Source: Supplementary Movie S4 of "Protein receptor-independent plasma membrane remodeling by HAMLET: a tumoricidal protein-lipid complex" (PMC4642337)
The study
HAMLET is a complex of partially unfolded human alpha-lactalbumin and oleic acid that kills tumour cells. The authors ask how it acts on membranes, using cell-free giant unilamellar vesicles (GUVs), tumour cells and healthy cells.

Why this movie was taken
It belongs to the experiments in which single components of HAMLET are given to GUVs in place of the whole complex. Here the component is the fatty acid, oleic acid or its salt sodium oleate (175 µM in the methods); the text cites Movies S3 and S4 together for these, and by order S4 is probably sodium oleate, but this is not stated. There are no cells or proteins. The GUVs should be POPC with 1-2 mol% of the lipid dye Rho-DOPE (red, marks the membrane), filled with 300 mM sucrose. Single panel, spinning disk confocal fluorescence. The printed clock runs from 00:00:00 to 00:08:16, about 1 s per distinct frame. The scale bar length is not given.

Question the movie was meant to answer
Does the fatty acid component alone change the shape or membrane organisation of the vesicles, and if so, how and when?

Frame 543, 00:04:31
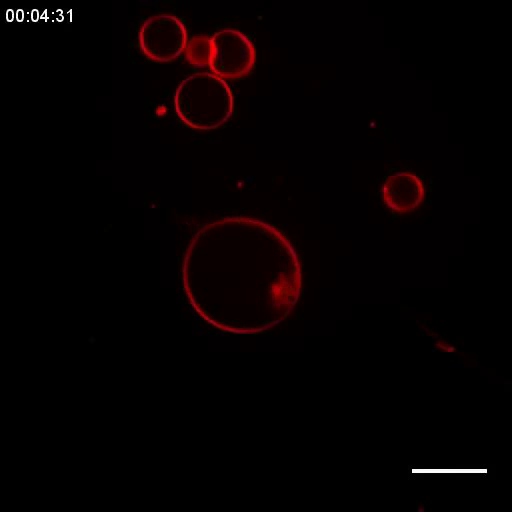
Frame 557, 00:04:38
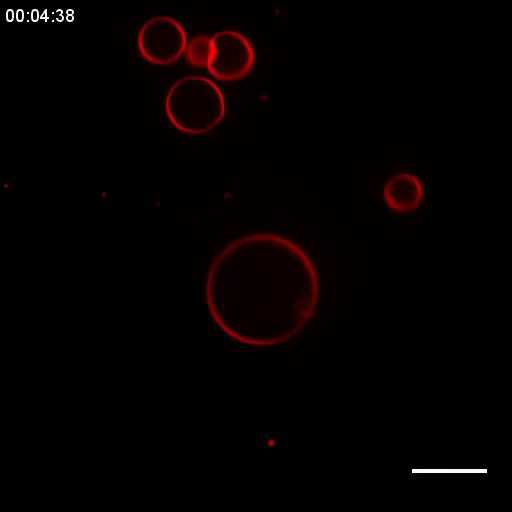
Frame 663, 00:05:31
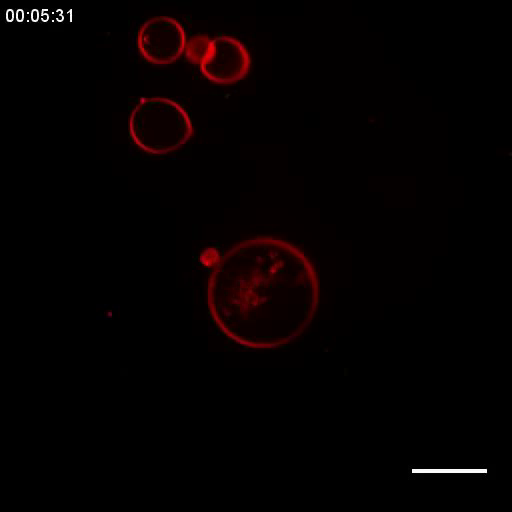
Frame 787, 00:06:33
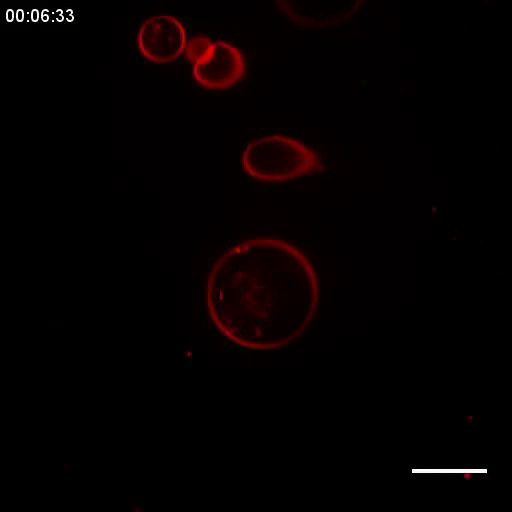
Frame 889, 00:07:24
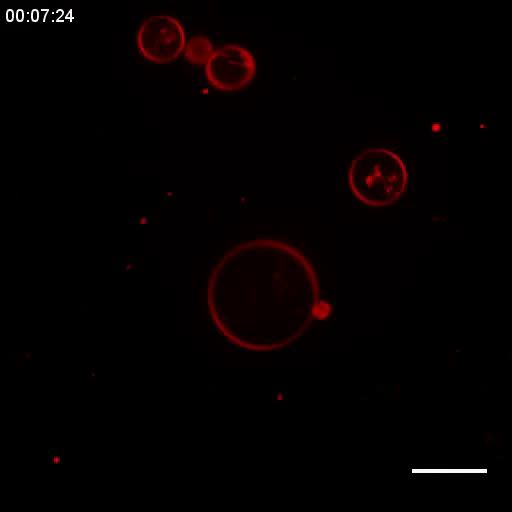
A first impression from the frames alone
The freed vesicle is pulled back to its vanished partner's site, and the pull starts as the partner disappears. Seen: the partner shrinks to a filled disc by about 00:05:04 and fades by about 00:05:24. The freed vesicle, several diameters away, first turns pointed at about 00:05:12, with the tip facing that site. It then travels tip first, speeds up, lengthens, and stops about one radius from where the partner sat. A faint thread joined the two at 00:03:52-00:03:58. Inference: a thin tether lasted unresolved for over a minute, and its force rose as the partner collapsed or flattened. A passive tube under constant tension would pull with roughly constant force, and a spring would weaken as it shortened. Growing speed and growing elongation need rising tension, zippering onto an adhesive patch, or changing flow. The link between one vesicle's end and another's retrieval is not explained by the background.

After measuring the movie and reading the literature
Swept-off vesicle is reeled back against the flow
In one movie, two lipid bubbles that the current had carried away came back upstream to where they had been, the first apparently drawn by a membrane thread too thin to see during the pull; whether its neighbour's disappearance triggered the pull is untested.

What could not be tested comes first: no frame shows a thread during the return, flow beside the vesicle was almost unsampled at 290-380 s, and one partner's loss cannot establish cause.

The reader's description holds. The current peels a vesicle (V) from an anchored partner (P), and a faint straight thread joins them at 3:52-3:59. V slows steadily, halts about 252 pixels from P at 330 s, and comes back to 31 pixels, about one radius, where it stays. Its speed rises to about 4 pixels/s and its aspect ratio to 1.5-1.7, then it rounds up.

It moved against the current. Between 330 and 412 s, 0 of 94 particle steps went toward P; the median was 15 pixels/s the other way, and two particles seen next to V also moved oppositely. Something pulled it; a retained membrane tube is likeliest. The tip lay on P's bearing in 40 of 40 frames at 300-350 s, but upstream is nearly the same direction, so the stronger evidence for the site is where V stopped. V blurs and refocuses near the end, so it changed height.

The proposed trigger is weaker, with evidence both ways. For it: speed and elongation steepen at 335-337 s, 10-15 s after P leaves the slice. Against it: V had been slowing from about 250 s and was pointed by 300-310 s, and P, which shrinks from the first frame, may merely have dropped below the slice height (inference). A second vesicle, the large central one, was swept up to 157 pixels, then returned against the flow at 252-282 s, peaking near 6 pixels/s and ending 17 pixels from its start. P was still visible and no neighbour was seen to vanish. Its own tube and anchor were not seen, so a hidden change there remains possible. Thus 2 vesicles returned, 1 without a seen collapse; other displaced vesicles left the field, so this is not general behaviour.

The need for rising tension is modest: slip grows perhaps 1.3-1.5-fold on sparse data. Slower flow (-7.7 at 350 s), height, friction or returned slack could contribute.

The paper reports only internal tubules for Movies S3-S4 (Fig. 2D). Elastic tethers left by shear are established (PMC3211838). Four other movies offered no swept vesicle. This is familiar physics in a new setting; the collapse-driven winch stands at about one in eight.

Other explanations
1) Carried by flow: 0 of 94 sampled steps agree, and two particles beside V move the other way. Counter-flow at another height was not measured (4%).
2) Flow drop lets a constant-force tube shorten: medians -15 at 290-335 s, -7.7 at 350 s (4 tracks), -21 at 365 s (1 track), -19 at 395 s when V was fastest. For the central vesicle, flow was -16.5 at 215 s and -10.7 at 260 s. So slower flow may help start either return (30% as contributor); it does not explain peak speed.
3) P's collapse or spreading raises tube tension (the reader's link): for, both breakpoints 10-15 s after P's loss, 1 event; against, pointing and slowing came earlier, and 1 of 2 returns had no seen collapse (15%).
4) Height change, wall friction or release from the chain vesicle it had touched: V leaves focus near the end; untested (30% as contributor).
5) Stage or focus drift: rejected for 284-496 s; the central vesicle stays within about 7 px and keeps its size.
Contributors overlap, so these do not sum to 100%.

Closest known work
Nearest opened: PMC3211838 (passages): nanotubes between vesicles, holding force set by bending stiffness and tension; its background says tethers stay attached to the surface when shear dislodges cells and are elastic. Left as new: a free vesicle under oleate returning against a measured drift, 2 events in one movie. PMC8564416 (opened, passages): nanotubes in the lumen as an area store drawn out by tension; no inter-vesicle tether. PMC6096984 and PMC9407364 (abstracts only): light-driven bud retraction; vesicles propelled by bacteria in membrane tubes; neither has flow-drawn tethers. From memory only: work on extrusion and retraction of tubes from giant vesicles under flow (about 2003) is the closest class; searches 24, 31 and 35 did not find it, so novelty is not established.

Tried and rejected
First tracking used wrong start coordinates and was discarded. Strip averaging for the thread after 4:20 found nothing, though it finds the visible one at 3:52-4:00. Idea that the reeled-in tube becomes internal tubules: both returning vesicles show internal membrane on or near arrival (central about 270 s, V about 406 s), but V was out of focus just before, and a chain vesicle that did not travel gained it by about 320 s. P's loss as proven cause: rejected for the reasons above. Tip direction as proof of aim at P: withdrawn, because upstream lies near the same bearing.

